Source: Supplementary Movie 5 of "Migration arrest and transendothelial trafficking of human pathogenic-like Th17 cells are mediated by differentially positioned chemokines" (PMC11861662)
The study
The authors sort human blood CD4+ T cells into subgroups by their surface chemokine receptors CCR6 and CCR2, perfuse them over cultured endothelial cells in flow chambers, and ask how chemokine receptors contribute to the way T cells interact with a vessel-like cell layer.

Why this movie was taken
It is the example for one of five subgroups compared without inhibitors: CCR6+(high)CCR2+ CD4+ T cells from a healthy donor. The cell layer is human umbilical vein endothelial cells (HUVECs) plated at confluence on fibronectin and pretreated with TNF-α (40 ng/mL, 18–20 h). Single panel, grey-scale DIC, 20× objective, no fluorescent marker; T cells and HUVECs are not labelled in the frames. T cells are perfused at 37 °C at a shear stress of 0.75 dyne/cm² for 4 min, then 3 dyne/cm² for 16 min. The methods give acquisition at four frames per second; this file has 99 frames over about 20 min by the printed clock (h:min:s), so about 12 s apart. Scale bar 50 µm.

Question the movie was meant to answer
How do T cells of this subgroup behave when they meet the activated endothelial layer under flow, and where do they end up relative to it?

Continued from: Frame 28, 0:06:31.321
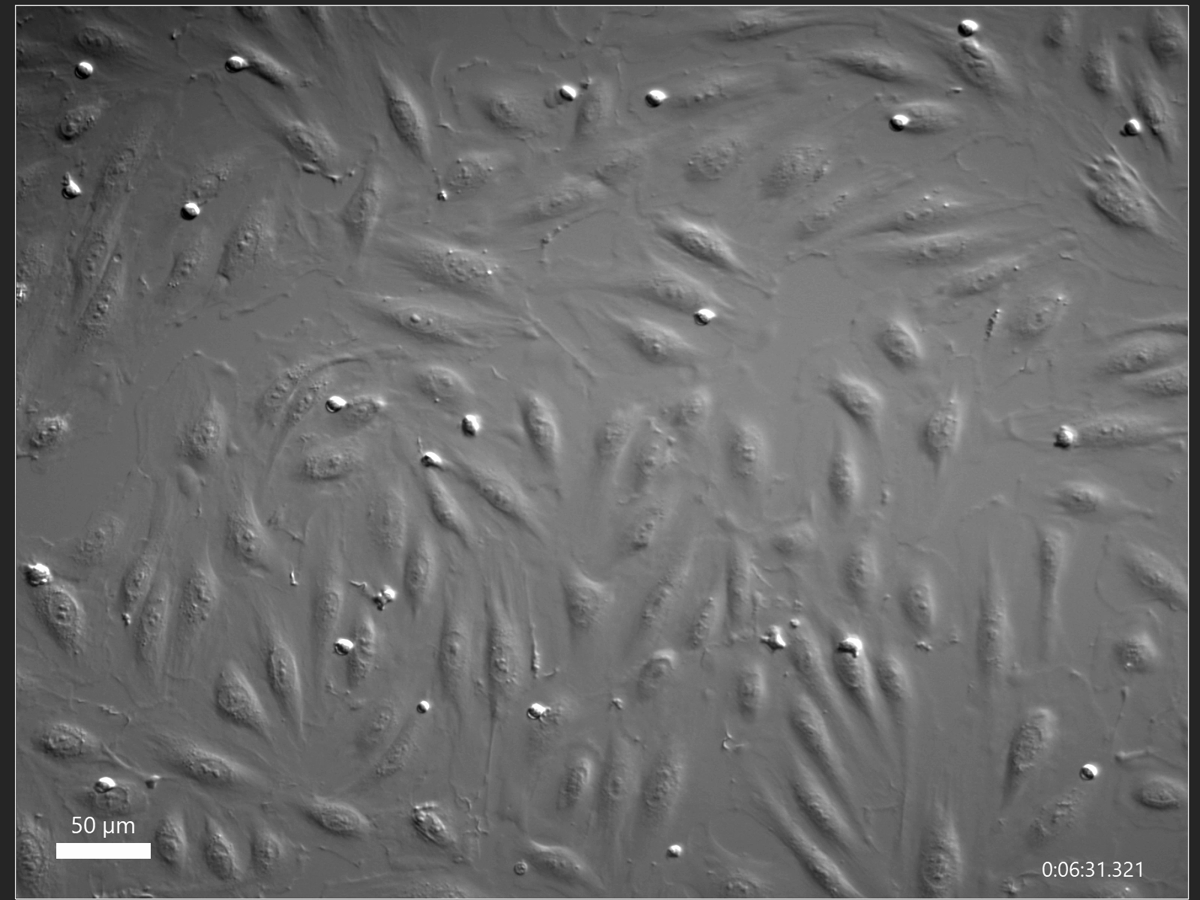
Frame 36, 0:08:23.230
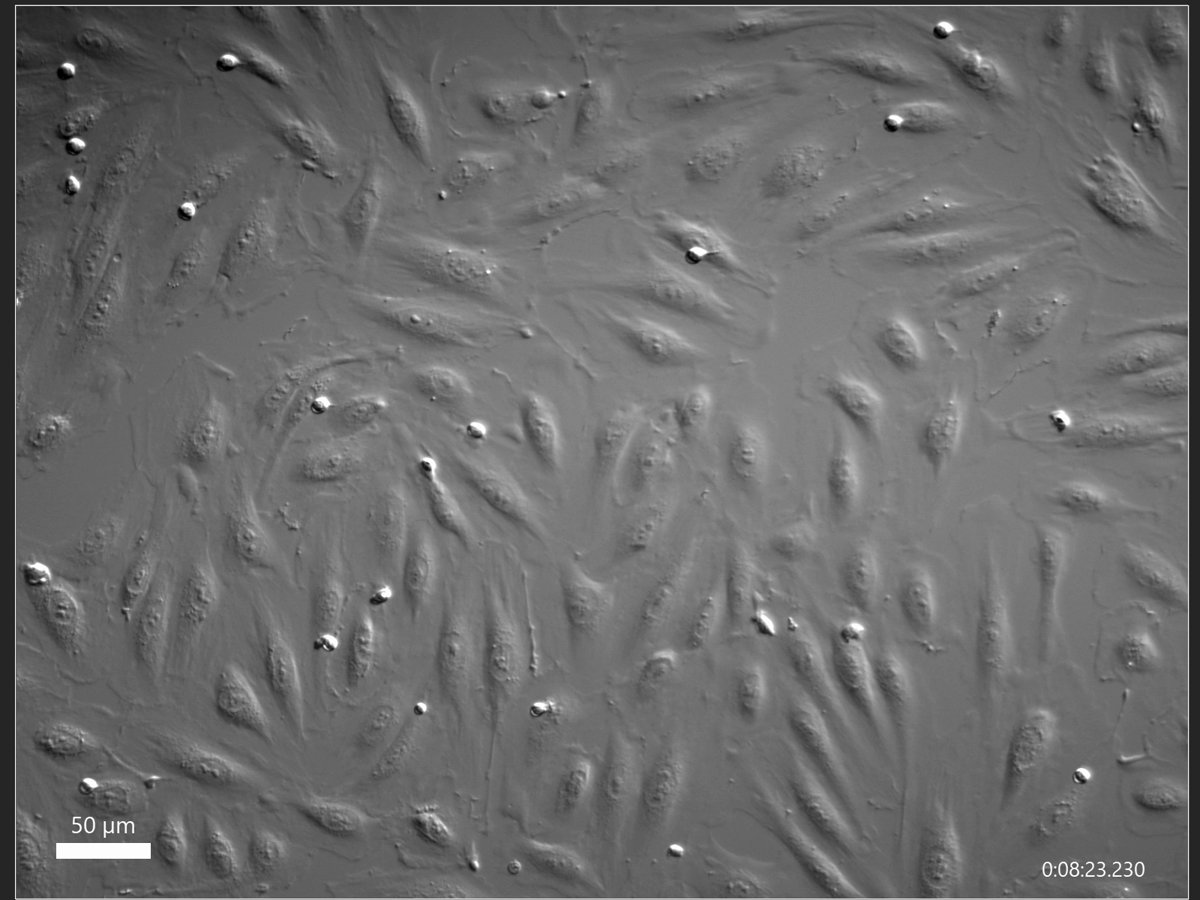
The T cells are moving beyond adhesion, and two more are probably crossing the endothelium. The left cell of the top-centre pair empties into the dim lobe beside it: the lobe swells as the bright part shrinks, and by about 7:50 only a bright bead is left, on a short stalk from a smooth, low body next to a HUVEC nucleus. This order fits the cell body passing underneath while its rear stays above. An upper-right cell beside an endothelial nucleus shrinks from about 7:26 to a small bright spot by 8:23. Neighbouring T cells stay bright, so focus alone is unlikely; flattening on top remains possible.

Other firmly held cells crawl: two on the right each move about 8 µm across the flow, which drag alone would not explain. Higher shear still permits arrest. A round cell probably slides about 85 µm to a spot above centre by 7:12, creeps roughly 20 µm farther while slowing, and becomes angular, consistent with integrin reinforcement. Weak bonds still fail: the right cell of the top-centre pair lets go by 7:12, and another just below the newcomer is gone by 7:54. About 19 bright cells remain, several still creeping downstream.

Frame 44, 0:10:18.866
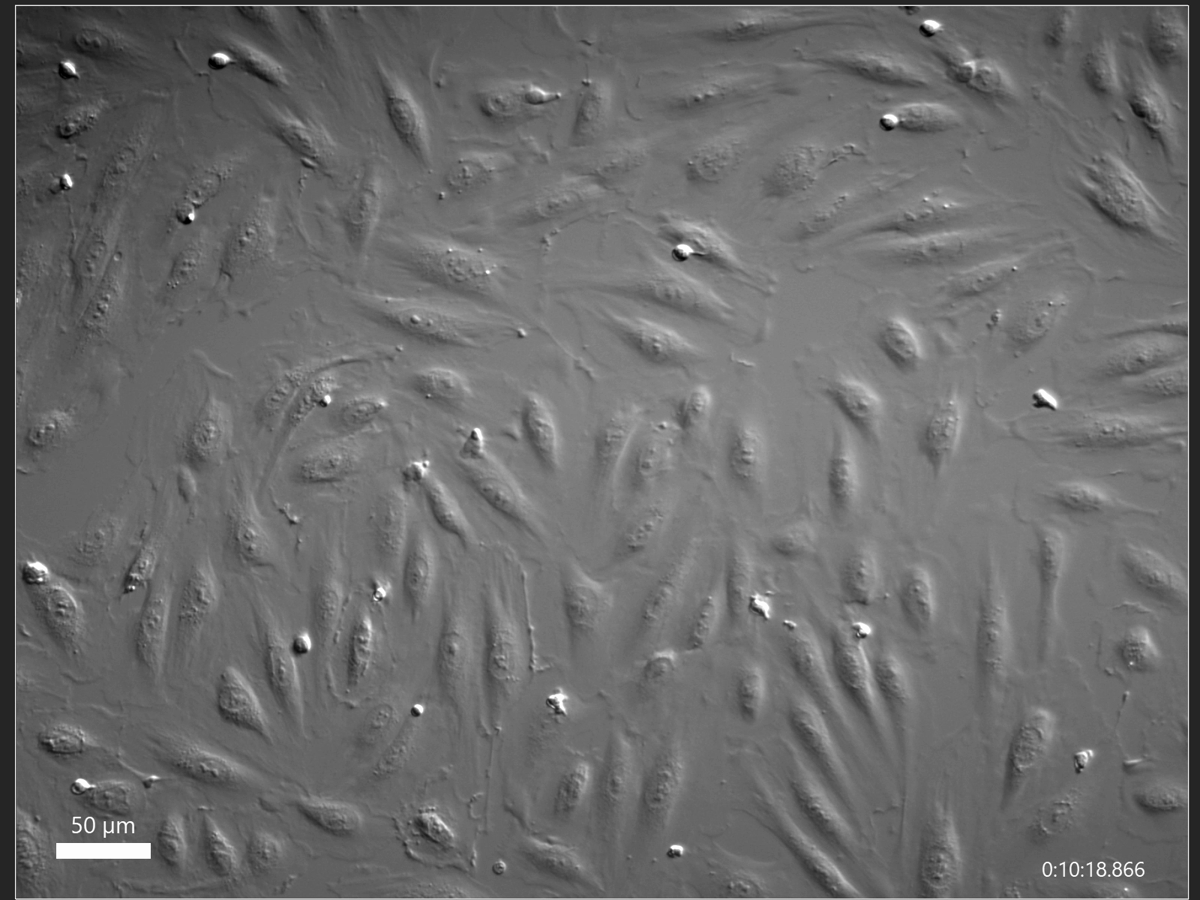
Probable transmigration now spreads among T cells that had resisted higher shear for minutes. In the centre-left cluster, the lower cell becomes lobed by about 9:21, and its round neighbour develops a bright tip and a dimmer, broadened side by 10:04. An upper-left cell held since about 1:00, and a round one on a HUVEC nucleus at the cluster's edge, shrink from about 9:50 to small bright tips, the former on a plainly dim body. A bright tip on a growing dim body repeats the top-centre sequence, as if each cell were threading beneath the HUVECs with its rear last; flattening on top remains possible.

The earlier candidates gain support. The top-centre body lengthens as its stalked bead almost vanishes. The upper-right cell's bright spot is gone by 8:52, and a dim, domed body then appears about 10 µm away beside the HUVEC nucleus, as if the cell had moved on underneath.

Other cells crawl on top: a lower-centre one advances about 9 µm against the flow, and one on the right moves about 8 µm across it. Weaker bonds persist: an upper-left round cell slides out of view by about 9:50, and one below the cluster rounds up while shifting about 13 µm downstream.

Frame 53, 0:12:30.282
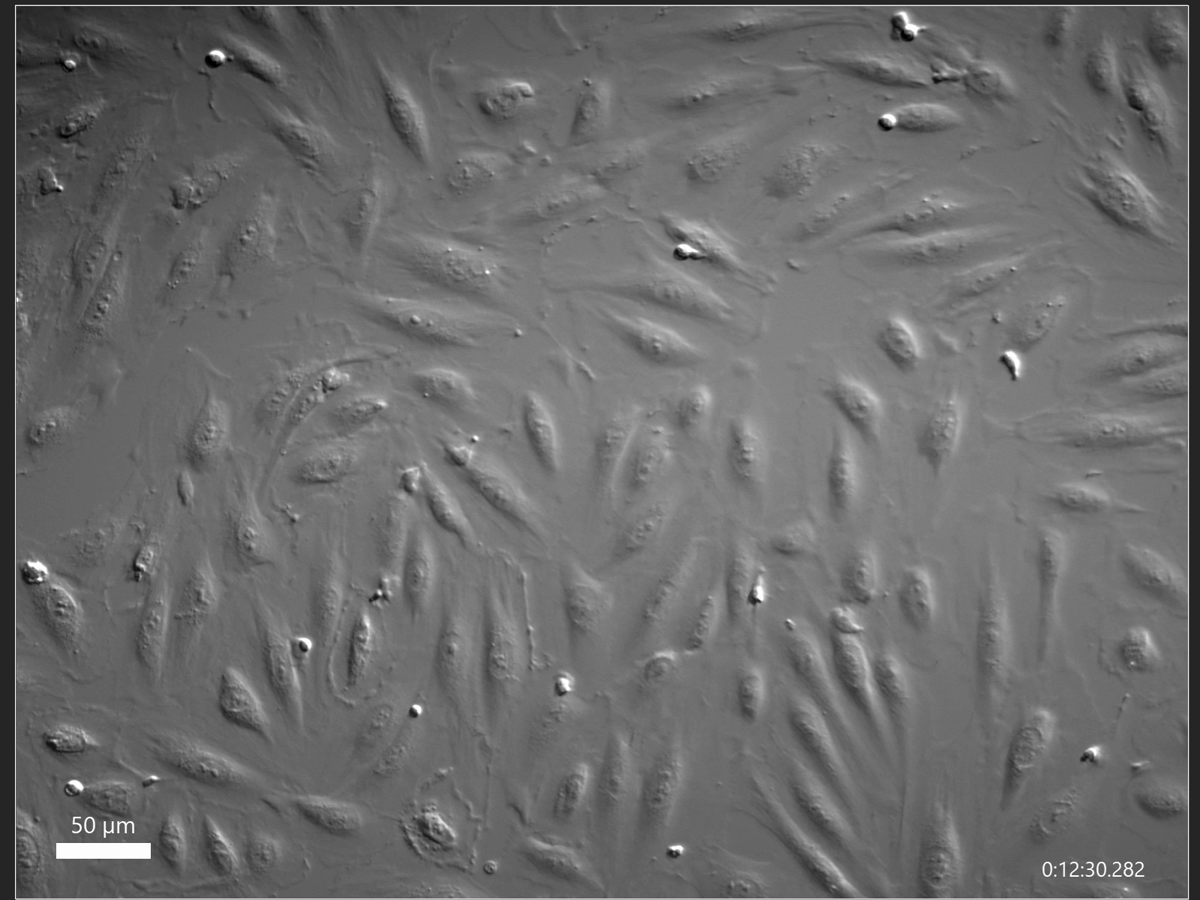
Probable transmigration continues in several T cells within the same two minutes. The clearest sits beside a right-of-centre HUVEC nucleus: its round, bright body becomes hooked by 11:02, flattens to a bright bar with a dimmer part by 11:31, and is a dim, lobed body by 12:30. This graded loss of height fits a cell squeezing under the endothelium, probably by actin-driven protrusion with LFA-1 on ICAM-1. Both centre-left cluster cells, the round cell at the cluster's edge and two upper-left cells also become dim bodies in or near their places, one keeping a bright bead on a stalk. Detachment therefore explains little of the fall in bright cells from about 19 to 13. Neighbours stay bright, arguing against focus; flattening on top remains possible.

The first cell to dim, at the upper right, stretches and shifts about 8 µm downstream off its HUVEC nucleus while still low.

Other T cells are still searching above: a comma-shaped one on the right crawls about 25 µm, much of it across the flow. A round newcomer probably slides about 50 µm downstream between 11:02 and 11:31, then is gone.

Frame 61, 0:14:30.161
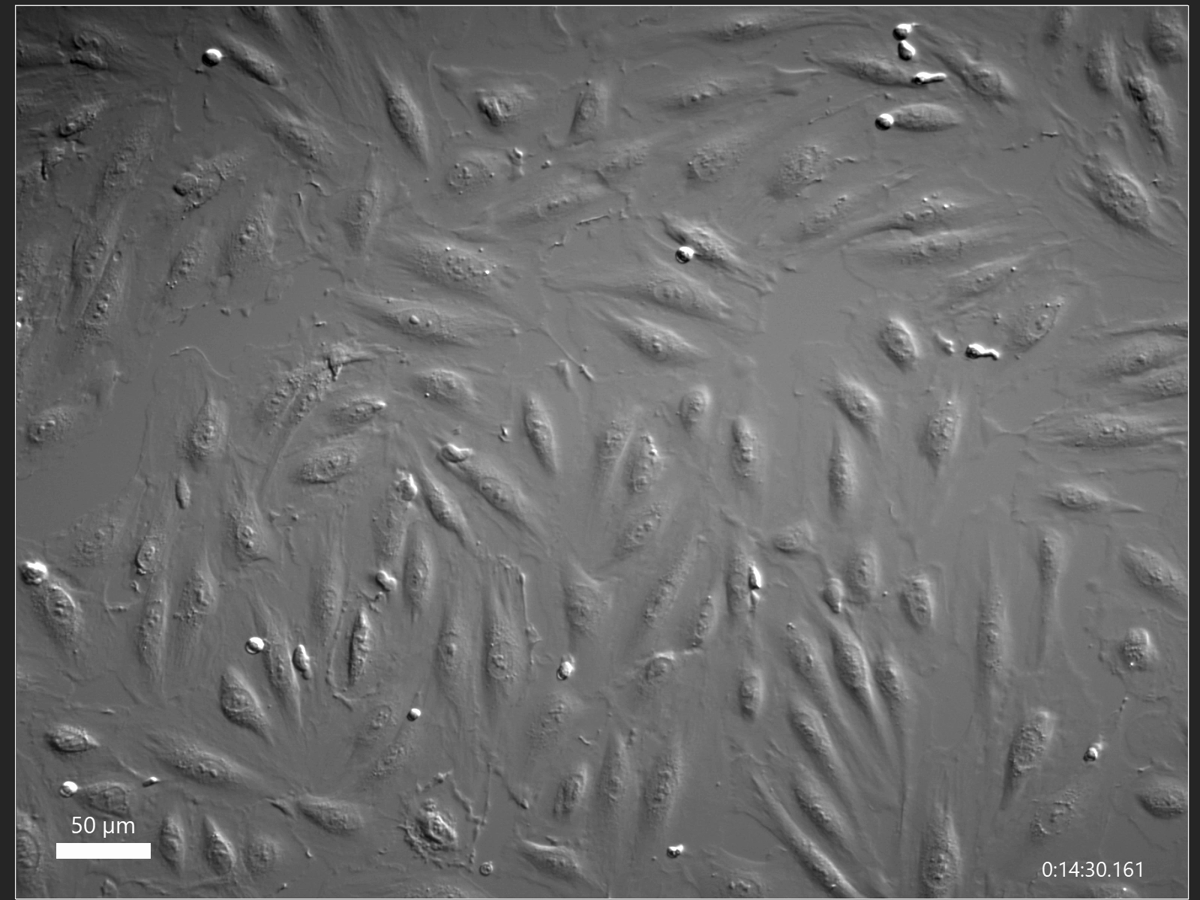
The T cells that dimmed earlier behave like live cells, most of them probably under the endothelium. The clearest candidate, right of centre, moves about 16 µm, mostly across the flow, while remaining dim. That favours migration beneath the HUVECs over detachment or inert remnants, although crawling while flattened on top cannot be excluded. One centre-left body loses its stalked bright bead by about 13:45 and becomes smooth and lens-shaped, probably as its rear is released. Two more cells probably cross: an upper-left one is dim by about 13:00, and one left of centre shrinks to a bright bead on an elongated body by 14:15.

Dimming is not always final. The upper-right cell that dimmed first, before 5:00, regains bright relief from about 13:00, becomes a bright rod and shifts about 10 µm downstream. It may have climbed back above the layer, or been flattened on top all along, so low relief alone does not prove position.

About 13 bright cells remain, some still searching: the comma-shaped cell stretches and moves about 17 µm, now mainly downstream, and a lower-centre cell crawls about 9 µm across the flow. A round newcomer instead slides about 70 µm downstream in 45 s, so new contacts can form but remain weak.

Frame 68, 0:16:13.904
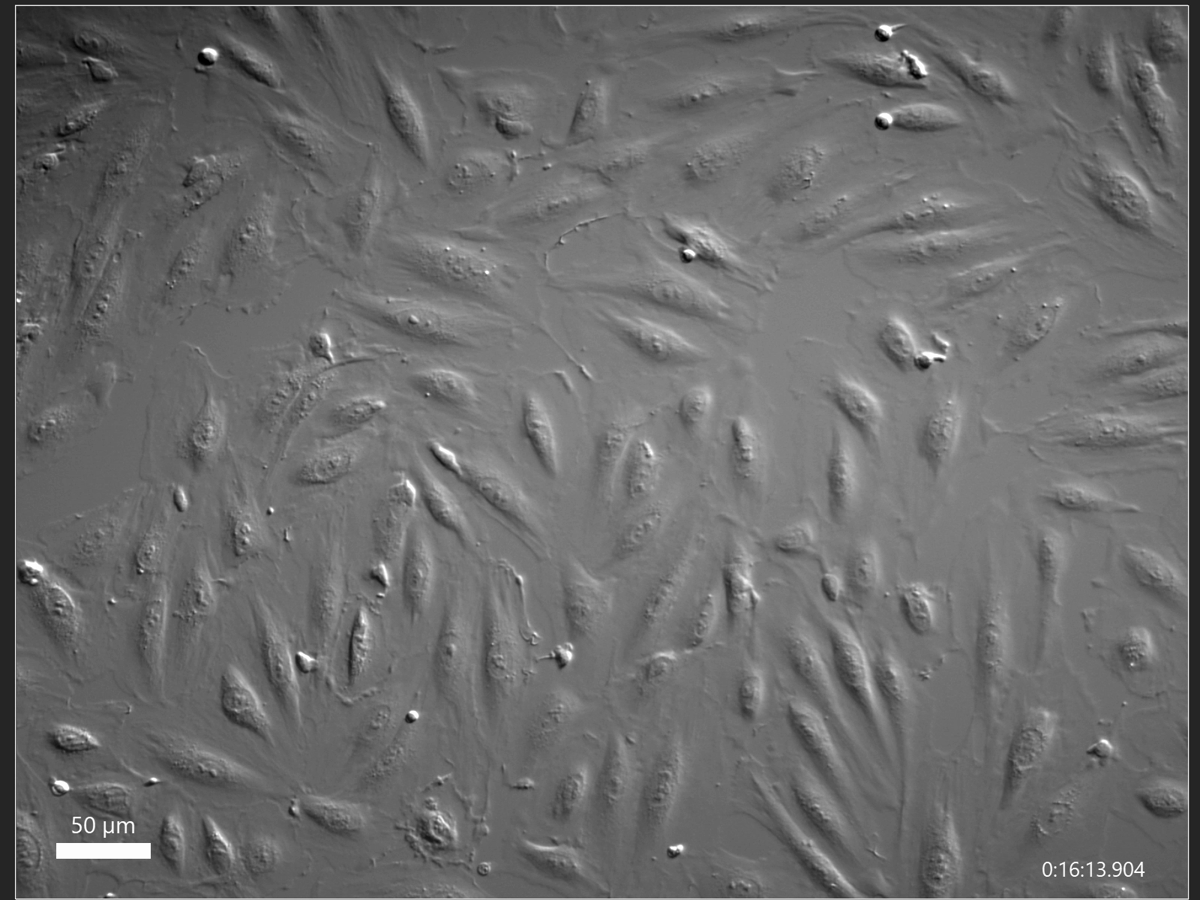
The clearest new event is probable transmigration, seen through to near completion: the hooked T cell beside a HUVEC nucleus just right of centre steadily loses its bright relief from 14:45, keeps only a small bright point by 15:30, and is a dim, low body by 16:13. The shrinking point is probably the last part still above the layer, while actin-driven protrusion pulls the rest beneath. Nearby T cells stay bright, so focus is an unlikely cause, though flattening on top remains possible. An older dim oval body farther right persists, consistent with a cell kept beneath the endothelium.

Others are still searching. The comma-shaped cell crawls nearly 30 µm, mostly downstream, toward a HUVEC nucleus while repeatedly changing shape. At the upper right, one T cell shifts about 10 µm downstream trailing a thin tail, perhaps a rear adhesion slow to release, and two neighbours come into contact. A cell at the lower right shifts about 4 µm against the flow as it becomes lobed.

Weak adhesion still fails: a round cell on the lower left slides roughly 100 µm in 30 s, then is gone. About a dozen bright cells remain.

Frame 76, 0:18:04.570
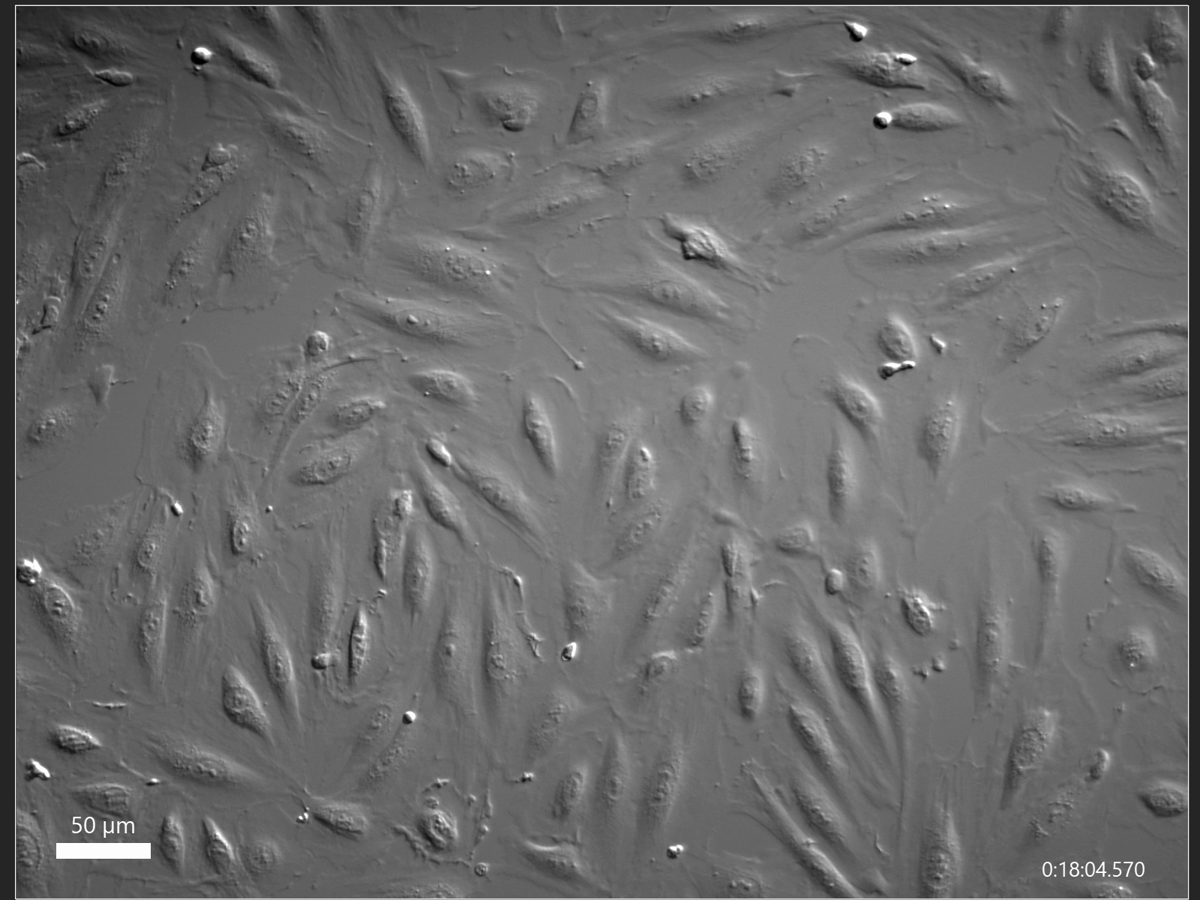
Transmigration is now probably the main fate of the adherent T cells, and no clear new arrest replaces those lost from above. The top-centre cell overlapping a HUVEC nucleus keeps its bright bead until about 17:23, then loses it by 18:04, leaving a dim, ragged body, as expected if its last part slipped below. The lobed lower-right cell dims sooner, from about 16:55, becoming a smooth oval. Left of centre, another cell turns dim and rounded while shifting about 8 µm against the flow, so it is unlikely to be just a remnant. Bright neighbours argue against focus, though flattening on top remains possible.

Others still search above. The comma-shaped cell crawls about 15 µm downstream and flattens into a bright rod beside a HUVEC nucleus. It leaves behind a small body that was already there as a low patch before the cell arrived, so this is not a shed tail. The upper-right cell moves about 15 µm downstream as its tail shortens, fitting rear-adhesion release. A lower-left cell becomes irregular while creeping a similar distance. About seven bright cells remain.

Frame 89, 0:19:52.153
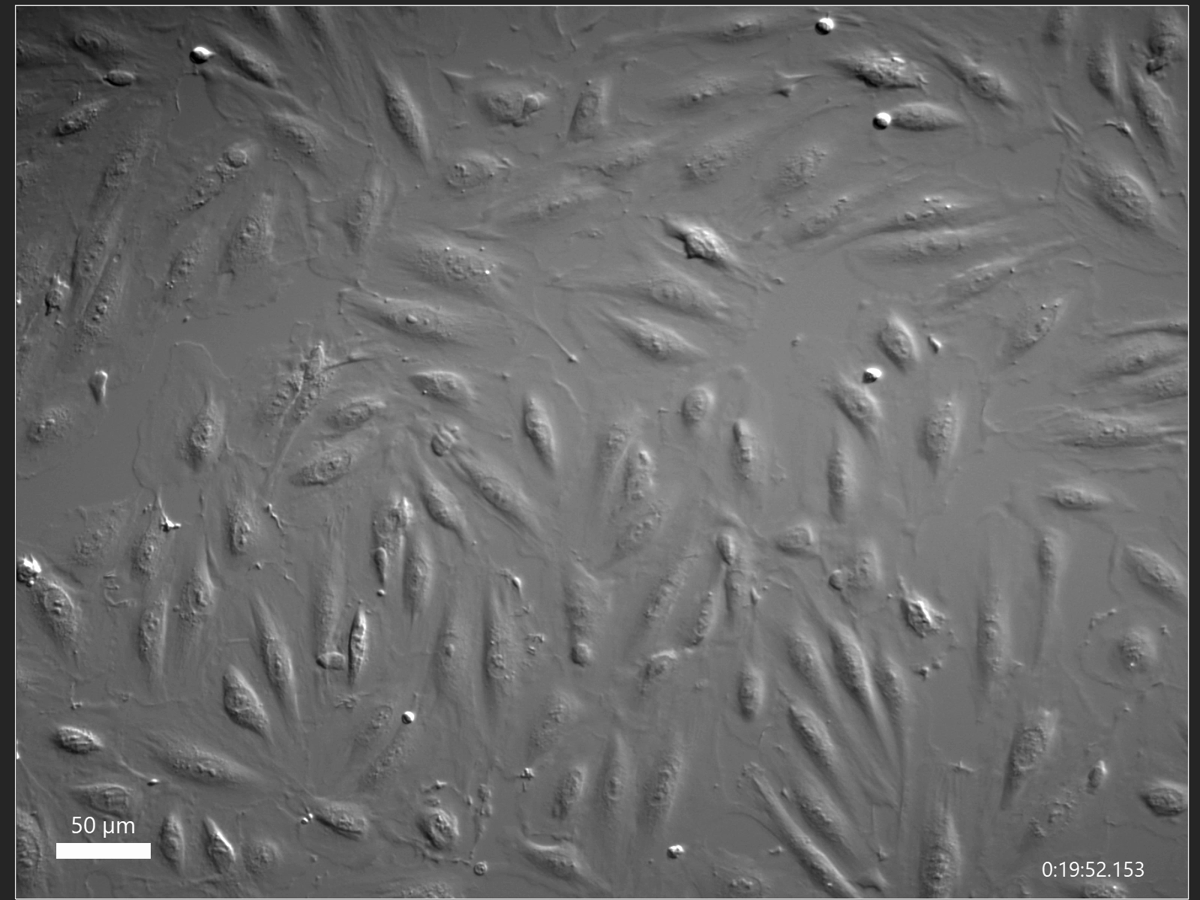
The last T cells on top are still dwindling. One in the lower centre, held since before the shear step, loses its final bright bead between 18:59 and 19:27 and becomes a smooth, dim body beside a HUVEC, a late probable crossing. The bright rod on an upper-right HUVEC nucleus fades to a ragged, low outline, so the cell that dimmed early and then re-brightened may be going under again. Flattening on top remains possible.

Cells that had already dimmed keep moving. In the centre-left area, a rounded one becomes ragged over a HUVEC nucleus and an elongated one becomes lobed while shifting about 7 µm, both losing the relief they still had. A dim upper-left T cell moves about 10 µm against the flow, supporting active migration below the layer.

Not every cell commits. The comma-shaped cell rounds up as it shifts about 13 µm downstream, and the upper-right cell rounds up after losing its tail, probably as rear adhesions release or integrin contacts shrink. The irregular lower-left cell slides out of view. Only four T cells remain clearly bright; the other bright bodies were there before any T cell arrived. The HUVEC layer stays largely unchanged.

